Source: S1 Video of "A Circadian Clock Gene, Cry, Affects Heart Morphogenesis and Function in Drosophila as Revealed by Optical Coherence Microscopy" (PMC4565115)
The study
The authors use optical coherence microscopy (OCM), a label-free method that forms images from back-scattered light, to follow the heart of living Drosophila from larva through pupa to adult, and test what the circadian clock gene dCry does in it by RNAi in heart and mesoderm.

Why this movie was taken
It is the larva stage 2 (L2) example in a series covering successive stages. It is a transverse M-mode recording (2D + time) across the heart tube around abdominal segment A7. The genotype is not stated for this file; it is probably the control (24B-GAL4/+). Top: grey-scale OCM cross-section, with brightness showing back-scattered light and no fluorescent marker; the heart is not outlined or labelled. Bottom: a graph of chamber area (µm²) against time (s), drawn as the movie plays, with a red star at the current time. The time axis runs from 0 to about 6.2 s. M-mode images were acquired at 128 Hz; the image has no scale bar.

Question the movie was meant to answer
How does the heart chamber behave over time at this larval stage?

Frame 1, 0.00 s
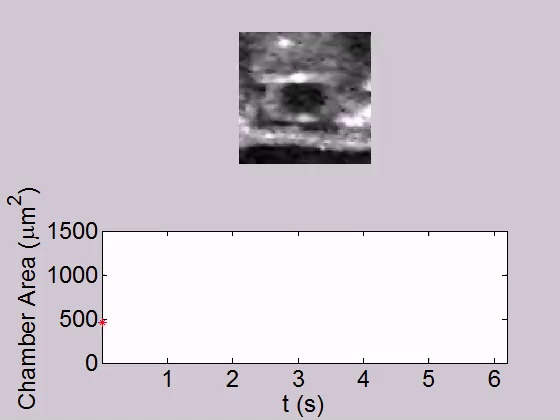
The system is the larval dorsal vessel, a muscular tube beneath the dorsal midline, cut across near A7 in its wide posterior heart chamber. Its wall is one layer of paired cardiomyocytes surrounding a lumen of hemolymph, flanked by pericardial cells and suspended by alary muscles. From other work, the larval beat is myogenic: a posterior pacemaker depolarises, calcium enters the coupled cardiomyocytes, and their myofibrils squeeze the lumen, driving hemolymph toward the aorta and head. As the muscle relaxes, elastic recoil and the alary muscles reopen the tube, and hemolymph refills it through the ostia. Chamber area over time therefore reports rate, rhythm, filling and the strength of contraction, giving an L2 reference for later stages and, if this is the control, for dCry knockdown.

At this moment the chamber is open: the dark central space is probably the lumen, since hemolymph scatters little light, and the brighter tissue around it includes the heart wall. The layered bright band beside it, with darkness beyond, is probably dorsal cuticle and epidermis, which would put dorsal at the bottom. The first measurement is about 460 µm², equivalent to a circle roughly 24 µm across. One point cannot say whether this is full diastole or part of a contraction or refilling; that needs the following beats.

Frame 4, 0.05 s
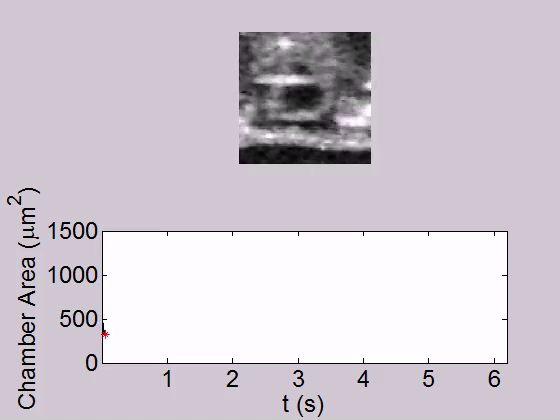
The heart is contracting at this level: chamber area falls from about 460 to 330 µm², a loss of nearly 30%, and the lumen narrows within a thicker, more distinct ring of wall tissue. Most of the drop comes in the first 0.03 s, then the area barely changes. The cuticle band stays in place, so body movement is an unlikely cause. Cardiomyocyte shortening fits better: as the myofibrils shorten around the tube, the nearly incompressible cells should thicken inward and displace hemolymph. That flow runs along the tube, so this cross-section cannot show it.

The slowing suggests that shortening is nearly finished, with calcium-activated force probably balanced by wall stiffness and the outward pull of the alary muscles. It could also be a brief pause, or imprecision in tracing a small lumen. The first point was therefore probably already within systole, not full diastole; the lumen remains open, so emptying is incomplete so far.

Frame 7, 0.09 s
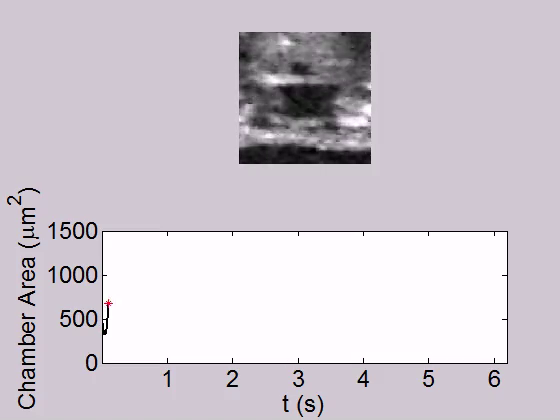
The heart has passed end-systole and is relaxing: chamber area doubles from about 330 to 680 µm² in roughly 0.04 s, and each step is larger than the last. The low near 330 µm² was therefore the end of this contraction, not a pause, and the rise past 460 µm² confirms that the recording began partway through systole.

The cardiomyocyte ring thins and spreads as the lumen widens, mostly sideways. The dorsal wall moves outward and largely closes the dark gap beneath the still cuticle, while the bright layer on the opposite side barely shifts. The muscle is probably clearing calcium into the sarcoplasmic reticulum through SERCA, so cross-bridges detach and stored elastic strain is released. The accelerating, largely lateral opening suits falling active tension against recoil and alary pull, though hemolymph pushed in from neighbouring segments could contribute. Neither calcium nor inflow is visible here, and filling has not yet levelled off.

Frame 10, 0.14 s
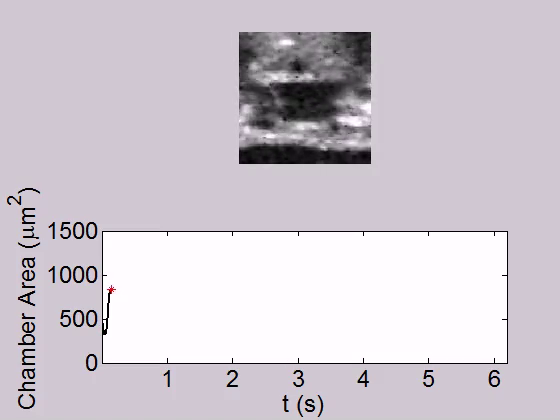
The heart is completing its rapid opening and approaching full diastole. Chamber area climbs from about 680 to 840 µm², but the gains shrink from about 120 to 30 to 10 µm² per step, so the curve bends toward a plateau. Nearly all the expansion from end-systole took about 0.07 s.

The lumen gains a little depth and width, and one side wall now shows as a thin, slanting line, as expected of stretched, relaxed cardiomyocytes. The cuticle stays put. With active tension probably almost gone, the tube seems to be settling where alary pull and internal pressure balance the passive stiffness of its wall and matrix. A fall in hemolymph inflow could also slow it, and flow is not visible.

If this is close to the maximum, the chamber gives up about 60% of its cross-section per contraction (840 to 330 µm²), a strong squeeze at this level. Whether it rests here or keeps creeping wider is still open.

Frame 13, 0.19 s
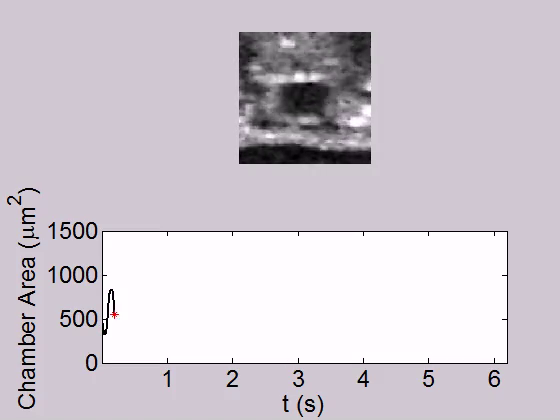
The heart has begun its next contraction with almost no rest: chamber area holds near 840 µm² for only about 0.02 s, then falls to about 720 and 550 µm², with each loss larger than the last. This answers the open question from the previous note: diastole here is a brief turning point, with no long plateau or slow further filling.

The side walls move inward and thicken, and the dorsal wall pulls away from the still cuticle, reopening the dark gap. The opposite wall trails: it eases outward until the area begins to fall, then moves in only about a third as far as the dorsal wall. Attachments may restrain it, or activation may reach the two sides at slightly different times. A new pacemaker wave has probably reached this segment; in fly cardiomyocytes, calcium entry through L-type channels and release from the sarcoplasmic reticulum recruit cross-bridges, which would explain the accelerating squeeze.

The recording opened at 460 µm² during the previous contraction, and the chamber is nearing that area again, so one cycle takes roughly 0.2 s, about 5 beats per second. One interval cannot establish rhythm.

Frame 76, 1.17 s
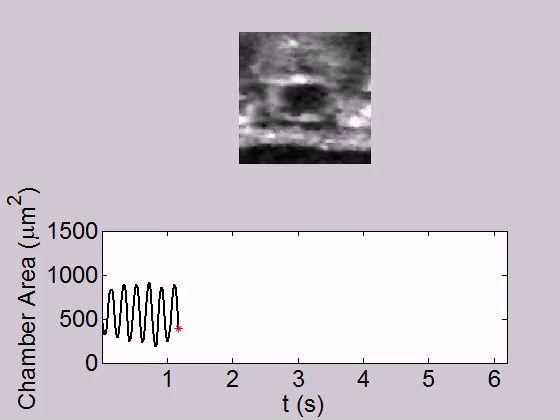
The heart is beating with a steady rhythm: five full cycles have passed since the first maximum, with peaks about 0.19 s apart (roughly 5.2 beats per second), and the chamber is now contracting again, near 400 µm². The even spacing, with no pause or extra beat, supports the earlier rate estimate and suggests regular pacemaker firing that reaches this segment every time. Filling and emptying each take about 0.1 s, so the heart never rests in diastole.

The plotted stroke size varies more than timing. Maxima stay between about 835 and 920 µm², but minima deepen from about 330 to 195 µm², then return to 250. The 60% area loss estimated earlier was therefore low; these beats remove about 65–80% of the plotted area. The deepest plotted squeeze follows the fullest chamber, which could reflect stretch-dependent force. Yet the dark lumen in the section is less than 10% smaller at that end-systole than at the previous few, so much of the dip may be tracing error on a small lumen. The cuticle stays still, arguing against large body movement.

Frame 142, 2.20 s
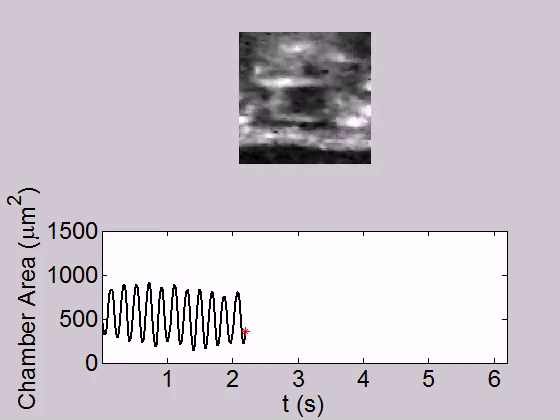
The heart keeps its rhythm while its filling declines slightly: five more cycles pass about 0.19–0.20 s apart, near 5.1 beats per second, and the chamber is now reopening at about 360 µm². Pacemaker timing therefore looks more tightly held than stroke size.

Maxima slip from about 890 to 755 µm², then recover to 810, while plotted minima deepen to about 145 and return to 225–230. Fractional area loss peaks near 83% and eases to about 70%. The deepest squeeze followed an ordinary filling of about 830 µm², which weakens the suggestion that stretch sets contraction depth. The visible lumen narrows at that end-systole too, but by about 10–15% where the plotted area falls by a third, so tracing probably exaggerates the dip.

Internal tissue, perhaps gut or fat body, moves toward the heart from about 1.3 s and is nearest around 2.1 s. The opposite wall also lies slightly closer to the still cuticle, so the chamber is shallower at its smallest filling but no narrower. The tissue could be pressing on the heart, or the level sampled could be changing, so the smaller maxima need not mean weaker muscle. The small dark space just beyond the opposite wall was already there in earlier beats, so it does not mark this change.

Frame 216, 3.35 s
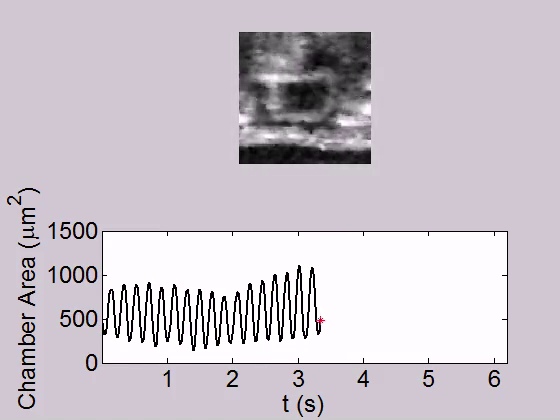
The heart now fills more with each beat while keeping its pace: six cycles pass about 0.19 s apart (5.2 beats per second), as maxima climb from about 810 to 1,105 µm², then ease to 1,085. Pacemaker timing therefore seems largely independent of chamber size.

The chamber deepens without widening: its depth at full diastole grows by about 15%, because the opposite wall shifts away from the cuticle, while the side walls and dorsal wall reach the same limits as before. Minima rise too, from about 225 to 330 µm². Area displaced per beat grows from roughly 650 to 750–820 µm², yet fractional loss stays near 70–75%. Stretch-dependent force could contribute. Sampling a larger, similarly shaped level of the tube should have raised width as well as depth, so it fits less well.

The tissue that had moved toward the heart now retreats, and the dark space beyond the opposite wall enlarges greatly between about 2.3 and 2.9 s and persists through the beat, while the cuticle stays nearly still. Release of pressure on that wall would explain why only depth recovers, though hemolymph load could also change. The earlier decline was therefore reversible, making progressive muscle weakening unlikely. The heart is now just reopening, near 490 µm².

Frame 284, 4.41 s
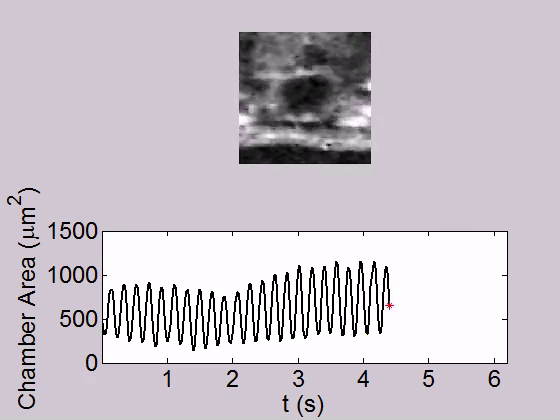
The heart has settled at its larger size and holds its pace: six more maxima arrive about 0.19 s apart (5.3 beats per second), staying between 1,085 and 1,155 µm² instead of climbing further. Minima level off near 305–345 µm², so each beat still removes about 70% of the area. The pacemaker wave appears to reach this segment every time, with no dropped or extra beat.

Opening and closing still take about 0.1 s each, as in the smaller early beats, so the wall moves faster rather than longer. The dorsal wall still swings toward the cuticle and back, closing and reopening the gap. The chamber is now contracting, near 655 µm².

The dark space beyond the opposite wall is no longer enlarging, but it spreads toward the midline as the brighter tissue beside it gives way. Internal tissue is therefore probably still sliding past the heart, more slowly, while filling stays steady. That suggests any pressure on the wall has already been relieved, leaving the heart under a new, steady load. Wall stiffness limiting further filling is another possibility; area alone cannot separate these.

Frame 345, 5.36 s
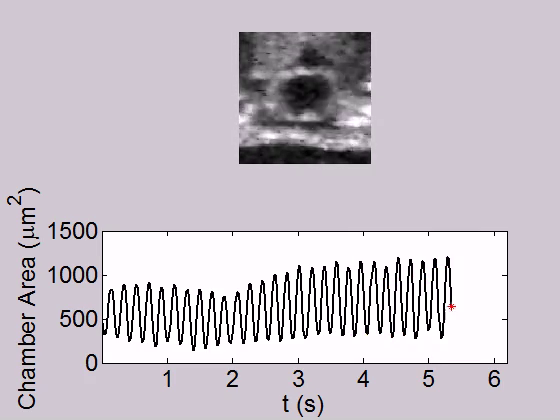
The heart keeps its pace and fills slightly more per beat: five more maxima arrive about 0.19 s apart (5.3 beats per second), reaching 1,160–1,205 µm². Filling had therefore not reached its limit at 4.41 s, which weakens wall stiffness as the explanation for that plateau.

Most plotted minima are slightly lower, near 280–315 µm², so these beats appear to remove about 73–76% of the area. Stronger cardiomyocyte shortening would fit, but the visible lumen does not support it: at end-systole it is a little larger than in the previous interval, because the chamber is slightly deeper. One beat near 5.0 s is plotted as stopping at about 375 µm², yet its lumen closes at least as far as in the beats beside it. Both changes are therefore more likely tracing variation than altered contraction, and the pacemaker signal, which brings each maximum on time, was probably normal throughout.

The dark space beyond the opposite wall persists and the cuticle stays still, so surrounding conditions look stable. The heart is now mid-contraction near 640 µm², its wall a thick ring.

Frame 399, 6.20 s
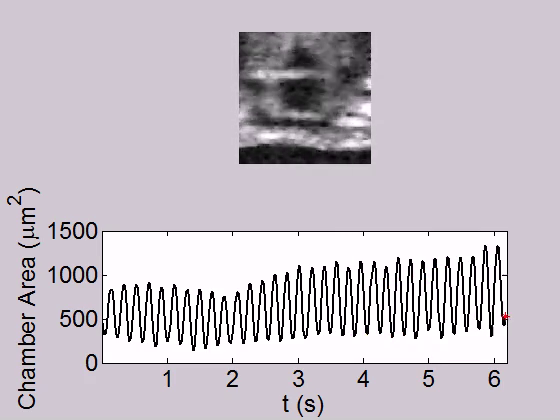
The heart fills to its largest size yet without changing pace: four more maxima arrive about 0.19 s apart, two near 1,210 µm² and then two near 1,335 µm². Across the recording, 32 maxima average 5.2 beats per second with none missed, so pacemaker timing stays steady while diastolic area varies by about three-quarters.

The last two fillings differ from the earlier enlargement because the chamber widens as well as deepens. One side wall moves outward, adding about 10% to the width, and stays visible as a distinct ring around a rounder lumen as contraction begins. Greater hemolymph filling, release of tissue beside the heart, or sampling of a slightly wider level could each do this, and the movie cannot separate them.

Plotted emptying is less consistent: minima run from about 330 to 385 µm², dip to 310, then stop near 435, so fractional loss ranges from about 67 to 77%. The visible lumen at end-systole does not copy the dip near 6.0 s but is larger there, so tracing probably adds to this scatter. The band along the opposite wall fades slightly and drifts farther from the cuticle, which stays nearly still. The heart ends just past end-systole, reopening near 530 µm².

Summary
The larval heart is a muscular tube whose posterior chamber fills with hemolymph as it widens and expels it as its cardiomyocytes shorten. In other work, a myogenic pacemaker and calcium release drive this cycle; neither is visible here. The recording opens during systole, which ends near 0.05 s at 330 µm². The chamber reopens to 840 µm² by 0.14 s, then contracts again with almost no diastolic rest.

The heart makes 32 filling peaks in 6.2 s, about 0.19 s apart (5.2 beats per second), with none missed. Stroke size changes more: the lowest plotted area is about 145 µm² near 1.4 s, and the smallest maximum about 755 µm² near 1.9 s. Filling recovers to 1,105 µm² by 3 s, stays near 1,085–1,215 µm² until 5.7 s, then reaches 1,335 µm². Until 5.7 s the slow enlargement is a deepening, as the wall opposite the cuticle drifts outward while width and the dorsal wall's swing stay much the same; the last two beats also widen.

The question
The movie answers this clearly for one L2 larva at one level. The chamber beats fast and regularly, at about 5.2 beats per second. It spends about 0.1 s opening and 0.1 s closing, and gives up roughly 60–83% of its plotted area, usually near 70–75%, without ever fully closing. The deepest values are the least certain, because the visible lumen shrinks less than the plotted minima at those beats. Frames from 0.00 to 0.19 s show a complete cycle; the 1.17, 4.41 and 6.20 s traces show the steady rate and changing size. It answers only partly why filling changes: compression fits the change in depth, but hemolymph load and sampling level are not excluded. It cannot show flow direction, long-term rhythm, other stages or any dCry effect, and genotype is not stated.

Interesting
1. *Neighbouring tissue may limit filling.* A bright structure beyond the opposite wall moves toward the heart from about 1.3 s, is nearest around 2.1 s, and is back by about 2.8 s. The opposite wall lies closest to the cuticle near the smallest maximum, at 1.9 s, and the chamber loses and then regains depth but not width. Gut or fat body could be pressing on the heart. The association is fairly clear, the cause is not. Image volumes with labelled gut, or press gently, while measuring area.

2. *Rate ignores filling.* Diastolic area varies by about three-quarters with little change in interval. In adult fly hearts, osmotic stretch lengthens diastole (PMC9515499), so the pacemaker here may be less sensitive, these changes may be too small or local, or part of the size change may be a sampling effect. I am confident of the steady rate, less of the insensitivity. Change hemolymph volume while recording rate and calcium.

3. *The two walls move differently.* The opposite wall moves with each beat, but only about half to two-thirds as far as the dorsal wall, and it trails by roughly 0.01–0.02 s, about one frame. Attachments, tissue load or oblique sampling could explain this. I am fairly sure of the smaller swing, less of the delay. Sever alary muscles and track both walls in several planes at a higher frame rate.

